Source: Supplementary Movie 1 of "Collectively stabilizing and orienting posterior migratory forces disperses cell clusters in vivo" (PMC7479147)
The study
The authors use two-photon live imaging of Drosophila embryos to study the cell behaviour and actomyosin of primordial germ cells (PGCs), a group of about 30-40 cells carried inside the embryo during gastrulation and surrounded by endoderm. They compare wild type with mutants lacking Tre1, a G protein coupled receptor.

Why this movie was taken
It is part of the basic description of PGC clusters in the two genotypes. Left panel: WT; right panel: tre1 mutant (labelled in the frames). PGCs express lifeact-tdTomato from the nanos promoter, reporting F-actin; one channel is shown in pseudocolour, dark to bright with rising intensity. Display ranges may differ between panels, so brightness should not be compared across them. Each frame is a maximum intensity projection, so cells at different depths overlap. Filming starts at embryonic stage 9; the printed clock runs from 0 to 46 min over 24 frames, about 2 min apart. The caption places the endoderm's epithelial-to-mesenchymal transition at about 20 min. No scale bar is visible.

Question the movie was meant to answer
How do the arrangement, shape, position and F-actin signal of the PGCs behave over time in each genotype?

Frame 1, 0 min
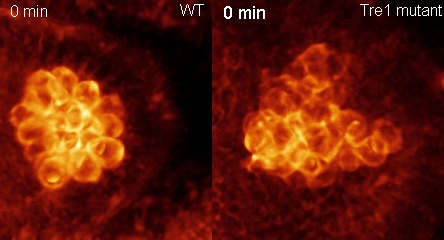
The primordial germ cells (PGCs) are waiting as a cluster in the pocket of the posterior midgut, the endoderm that surrounds them but is largely unlabelled here. From other work, PGCs leave around stage 10: they polarise, let go of one another and crawl out between endoderm cells, which loosen as they undergo their epithelial-to-mesenchymal transition. Tre1 is needed for this exit and is thought to act through G proteins and Rho1 on cell polarity and E-cadherin adhesion. Lifeact-tdTomato reports F-actin, mainly the cortex that sets cell shape and drives contraction, so the movie tests whether Tre1 organises the PGCs before and during exit.

At stage 9 the wild-type PGCs already form a compact rosette. Peripheral cells bulge outward with rounded cortices and taper inward, and F-actin is strongest in patches where they meet near the centre. This suggests a shared inside-out polarity, with actin-rich rears probably pointing inward, although overlapping cells in the projection could also add signal there. The mutant PGCs remain in contact but form an irregular, lobed group without a clear common centre, their F-actin foci scattered among cells and at the edge. A different viewing angle could contribute. One frame cannot show whether any cell is motile; a few inner rings and crescents may be protrusions or overlapping cells.

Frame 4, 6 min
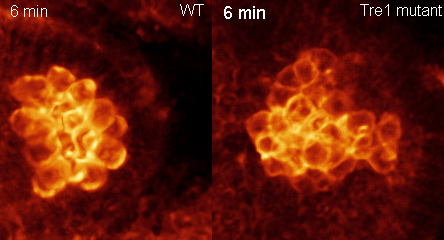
The wild-type PGCs keep their radial order while their actin cortex stays active, so the rosette looks like a maintained polarity rather than a passing packing. The same peripheral cells hold their places with round fronts facing the endoderm, and the clefts between several of them deepen as if neighbours were sharing less side contact. Their inner ends stay joined in an F-actin-rich core whose small outlines buckle and change shape every couple of minutes, probably through actomyosin contraction, though cells shifting in depth could contribute. F-actin crescents also mark some outward edges, so actin is not confined to the inner ends.

The mutant PGCs are not inert: their outlines and bright contacts reorganise between frames, and a strong inner band at 4 min has faded by 6 min. Yet no common centre forms, and many now show as rounded cortical rings. Loss of Tre1 therefore seems to spare cortical activity but not its shared orientation. Neither cluster has dispersed.

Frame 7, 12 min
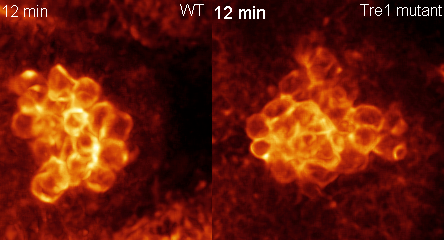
The wild-type PGCs are becoming more individual while staying gathered in one cluster. Several peripheral cells now show nearly complete, rounded actin cortices with deeper clefts between them, and the cell at the lower-left tip bulges further out. This fits a gradual loss of side-to-side contact, probably through cortical tension outcompeting adhesion. In the core, the narrow buckled outlines give way to round profiles, one of which has persisted since 10 min; these could be cells shifting in depth or rounded ends seen end-on. F-actin stays strong at the inner contacts, and no cell has left.

The mutant PGCs remodel more erratically. Contacts converge on an F-actin focus that builds at 8 min, becomes star-like at 10 min and is gone by 12 min, when a broad angular outline spans the middle. Mutant cells can therefore gather actin at a shared point but do not keep it there. This suggests Tre1 helps stabilise orientation, though overlapping cells could mimic the star. A small bright ring persisting at the far edge may be a bleb.

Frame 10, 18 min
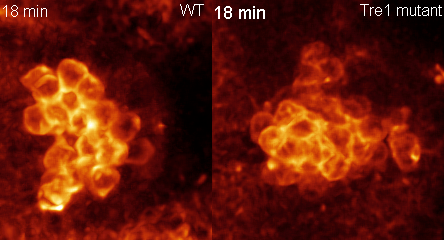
The wild-type PGC cluster is loosening from within just before the endoderm's reported EMT. A notch on one flank deepens and by 16 to 18 min a gap opens between upper and lower cell groups, so the single rosette stretches into linked subclusters. F-actin still concentrates at inner contacts, but its strongest focus shifts from one junction to another, suggesting local, pulsed contraction rather than one fixed hub. The cell at the lower-left tip holds a strong outer actin cap from 14 min, and a faint cell bulges outward on the opposite flank from 14 min; neither has clearly left. The cap could be a contracting cortex or an early protrusion.

In the mutant, the main mass stays tightly packed, its contacts forming a polygonal network by 18 min without lasting radial order. Yet outlying cells loosen: beside the former small ring, a rounded cell now lies across a narrow dark gap. Loss of Tre1 therefore does not prevent individual cells from drawing apart, though links at other depths may be faint, and this is not proof of migration through endoderm.

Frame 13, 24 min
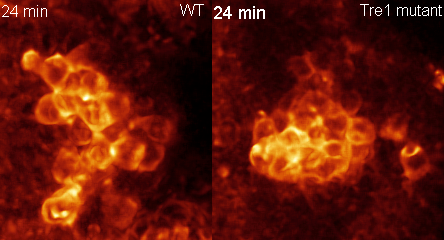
The wild-type PGCs are now pulling apart across the reported time of endoderm EMT, and a first cell lets go with a trailing rear. It sits on the flank beside a partner PGC. At 20 min it elongates outward with F-actin at its inner end, and by 22 to 24 min its broad, dim body lies clear of the group with a small F-actin spot on the side it came from. A single-plane view of the same pair (the paper's Movie 2) shows that spot as the tip of a tapering tail, so this is a polarised departure and not just a cell sinking from view. The partner keeps F-actin at two opposite poles, its inner contact and its outer edge. The inner pole could be a contractile rear still holding on; the outer one need not be a protrusive front, since PGCs elsewhere migrate by rearward cortical flow (PMC9473612). The upper group tapers by 24 min to a narrow F-actin-rich waist, and a rounded, actin-capped knob grows from its tip, either a bleb-like protrusion or a cell squeezing out. The loosening endoderm probably gives room for all this.

The mutant's main mass stays compact and keeps reshuffling its contacts. Its outlier, near a string of material at 20 min, lies about one cell diameter from the mass by 24 min with only a loose fragment between them. Its actin patch shifts around the cortex, so it has drawn apart without settling on one axis.

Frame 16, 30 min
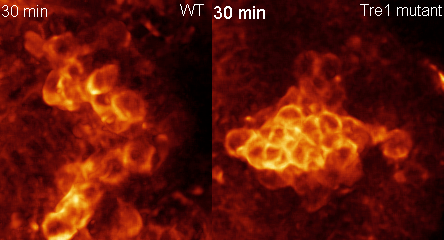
The wild-type PGC cluster has now split. The narrow waist between its upper and lower groups is lost by 26 min, and the gap widens through 30 min while cells inside each group stay linked in short chains. Failing adhesion, rear contraction and endoderm movement could all contribute. At the outer margin of the upper group a second PGC departs: its faint body tapers back to its neighbours at 26 min and lies outside them by 28 min, and a single-plane view (the paper's Movie 3) shows a tail still reaching the group. Next to it, one cell keeps a strong F-actin crescent on the side facing its neighbours from 26 to 30 min, while its opposite end tapers outward. Its body shifts only slightly, so this fits a contractile rear and lasting polarity before or during early departure. The knob stretches into a finger and then dims as a lobe beside its neighbour, so its identity remains unclear. The flank cell that left first is now a separate, rounded PGC.

Mutant PGCs stay in a compact honeycomb, although the mass broadens and one edge cell starts to round up. The outlier now lies closer, apparently joined by an F-actin-rich strand, through renewed contact, a bridging cell or tissue shift.

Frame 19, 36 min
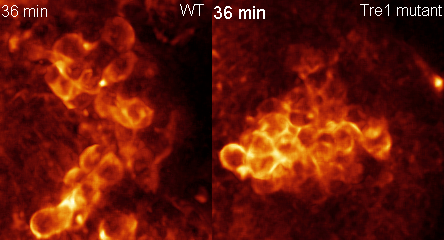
The wild-type PGCs are now breaking into individual cells and small groups, and one gives the clearest sign yet of a contractile rear. In the upper group, the cell with the inner F-actin crescent gathers that signal at its inner end from 32 min and into a compact spot by 36 min, as its body draws outward into a teardrop. This probably reflects actomyosin contracting a tail that still holds its neighbours, supporting the lasting polarity proposed earlier. The PGC outside it is now round and faint, but a bright F-actin spot sits on the edge of the upper group facing it at 34 to 36 min; in a single-plane view (the paper's Movie 3) this is the tip of its long, thin tail, so its body has moved out faster than its rear lets go. An adjoining pair separates from this group, and the lower cells become a looser chain; its tip cell stays rounded outward with strong F-actin toward the chain. The flank cell that had two F-actin poles dims and stretches outward by 36 min.

Mutant PGCs remain massed together. One edge cell rounds up yet stays attached at an F-actin-rich contact, while the outlier comes to abut the mass, so its separation was not a lasting exit. A strong focus at 34 min has dispersed by 36 min, again suggesting contractility without stable orientation.

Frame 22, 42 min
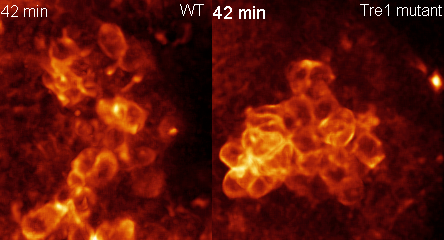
Wild-type PGCs keep dispersing, each trailing an F-actin-rich rear whose fate differs between cells. The teardrop cell keeps its compact F-actin spot at the inner end at 38 min; from 40 min its body is dim but still visible as a faint ring, and the spot has been drawn outward with it. A single-plane view (the paper's Movie 3) shows the two still joined, so the spot is a retained tail being dragged, not a remnant. The outer cell instead sheds its tail: in the same single-plane record it comes off at about 40 min, as the spot on the edge of the upper group fades here. That cell turns oval, and a thin line at its inner end at 42 min meets the margin of the teardrop cell, so it is probably not a new tail. On the flank, the stretched cell has a patch of F-actin toward the former cluster from 38 min, which a single plane (Movie 2) shows as its tapering rear. The lower tip cell also narrows toward an F-actin-rich inner end, and the chain thins to a neck between it and a rounded pair. Other faint PGCs lie further out, one with an actin spot.

Mutant PGCs rearrange without dispersing. The edge cell briefly becomes pointed at 38 min but rounds up again, still attached. A lobe becomes distinct on another side, perhaps by rising from depth, and stays connected. A strong arched contact at 40 min dissolves by 42 min, yet F-actin beside the edge cell persists, so some local foci last while others turn over.

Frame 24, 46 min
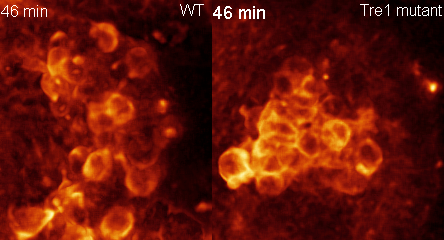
Wild-type PGCs end the movie as scattered single cells and small groups, and some still carry the rears that left the cluster last. The teardrop cell has rounded into a dim PGC with a short, thin stalk to its F-actin spot, which keeps moving outward with it. The flank cell shows the same form more fully: its tail, pointing back toward the former cluster, stands out at 44 min, and by 46 min it is a clear teardrop with F-actin along the neck and at the tail tip. It is probably a contracting rear being dragged or retracted. The upper outer cell, which had already lost its tail, rounds up with an F-actin crescent. PGCs thus either shed the tail or carry it with them. The neck linking the rounded pair to the lower tip cell stretches at 44 min and leaves only a thin spike by 46 min, so this contact has probably broken. The tip cell keeps its inner F-actin focus.

Mutant PGCs remain one mass. A large cell rounds up at one edge, still held at an F-actin-rich contact, while an opposite edge cell's actin patch shifts around its cortex. Tre1 loss thus spares cortical actin asymmetry, but coordinated polarity and dispersal fail. Whether adhesion or rear contraction fails first cannot be told from F-actin alone.

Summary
PGCs wait as a cluster in the endodermal midgut pocket until they release one another and leave. At 0 min the wild-type cells form a rosette, with rounded outer faces and F-actin concentrated at inner contacts. Side clefts deepen by 6 to 12 min, and a gap opens at 16 to 18 min, just before the reported endoderm EMT (about 20 min). A first flank cell leaves at 20 to 24 min with a tail pointing back, and the cluster splits by 26 min. From 26 to 36 min an outer cell moves off on a long tail, and its neighbour gathers F-actin into an inner spot as its body draws outward. One tail is shed at about 40 min; others are dragged along to 46 min, when single cells and small groups are scattered. Probably actomyosin contracts these rears while adhesion fails, and loosening endoderm gives room.

The tre1 mutant cells start as an irregular group. They keep remodelling F-actin and contacts, including a brief star-like focus at 10 min, but remain one mass. An outlier separates by 24 min, then rejoins by 36 min. Tre1 thus seems to coordinate and stabilise polarity rather than permit cortical activity.

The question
Wild-type PGCs go from a radial rosette (0 to 12 min) through linked subclusters (18 to 24 min) to dispersed cells and small groups (36 to 46 min); their spread (radius of gyration of the bright PGC area) grows by about 80%, against roughly 10% in the mutant. Their F-actin favours inner contacts, then rears and tails in several cells. Mutant PGCs lack lasting radial order, change shape and shuffle contacts, and stay together, with F-actin foci that mostly shift or fade. The movie answers clearly for these two clusters, best at 0, 24, 36 and 46 min. For the genotypes it answers only partly, with one embryo each, possibly different viewing angles and projected depth, though nuclear tracks in the paper's Movie 5 show the same contrast of outward paths and confined ones. It does not show myosin, adhesion or endoderm crossing, so the cause of the mutant defect stays open.

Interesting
First, wild-type PGCs loosen before the reported EMT (clefts by 6 to 12 min, gap by 18 min), while the first complete separation comes at 20 to 24 min. Loosening may begin within the PGCs, with endoderm change only allowing travel. Confidence is moderate, since endoderm is barely visible. Labelling both tissues, or blocking endoderm EMT, would test this.

Second, mutant cells can gather F-actin at foci (10 and 34 min) but rarely keep it there, although one edge contact persists. Tre1 may stabilise a polarity that can start without it; later work similarly reports unguided motility and randomly oriented rear proteins in tre1 clusters (PMC9473612). Confidence is moderate, because overlapping cells can mimic foci here. Tracking cells in 3D with Rho1 and myosin reporters, and activating Rho1 locally by light in mutants, would test it.

Third, two neighbouring wild-type PGCs treat their tails differently: one sheds its tail at about 40 min, the other drags its F-actin-rich tail to the end. The outcome may depend on whether adhesion at the tail tip yields before the neck breaks. Confidence is high for the two outcomes, which single-plane views of the same cells confirm (the paper's Movie 3), and low for the cause. An E-cadherin reporter with myosin, and adhesion lowered in single PGCs, would test it; a membrane marker would show what becomes of shed pieces.

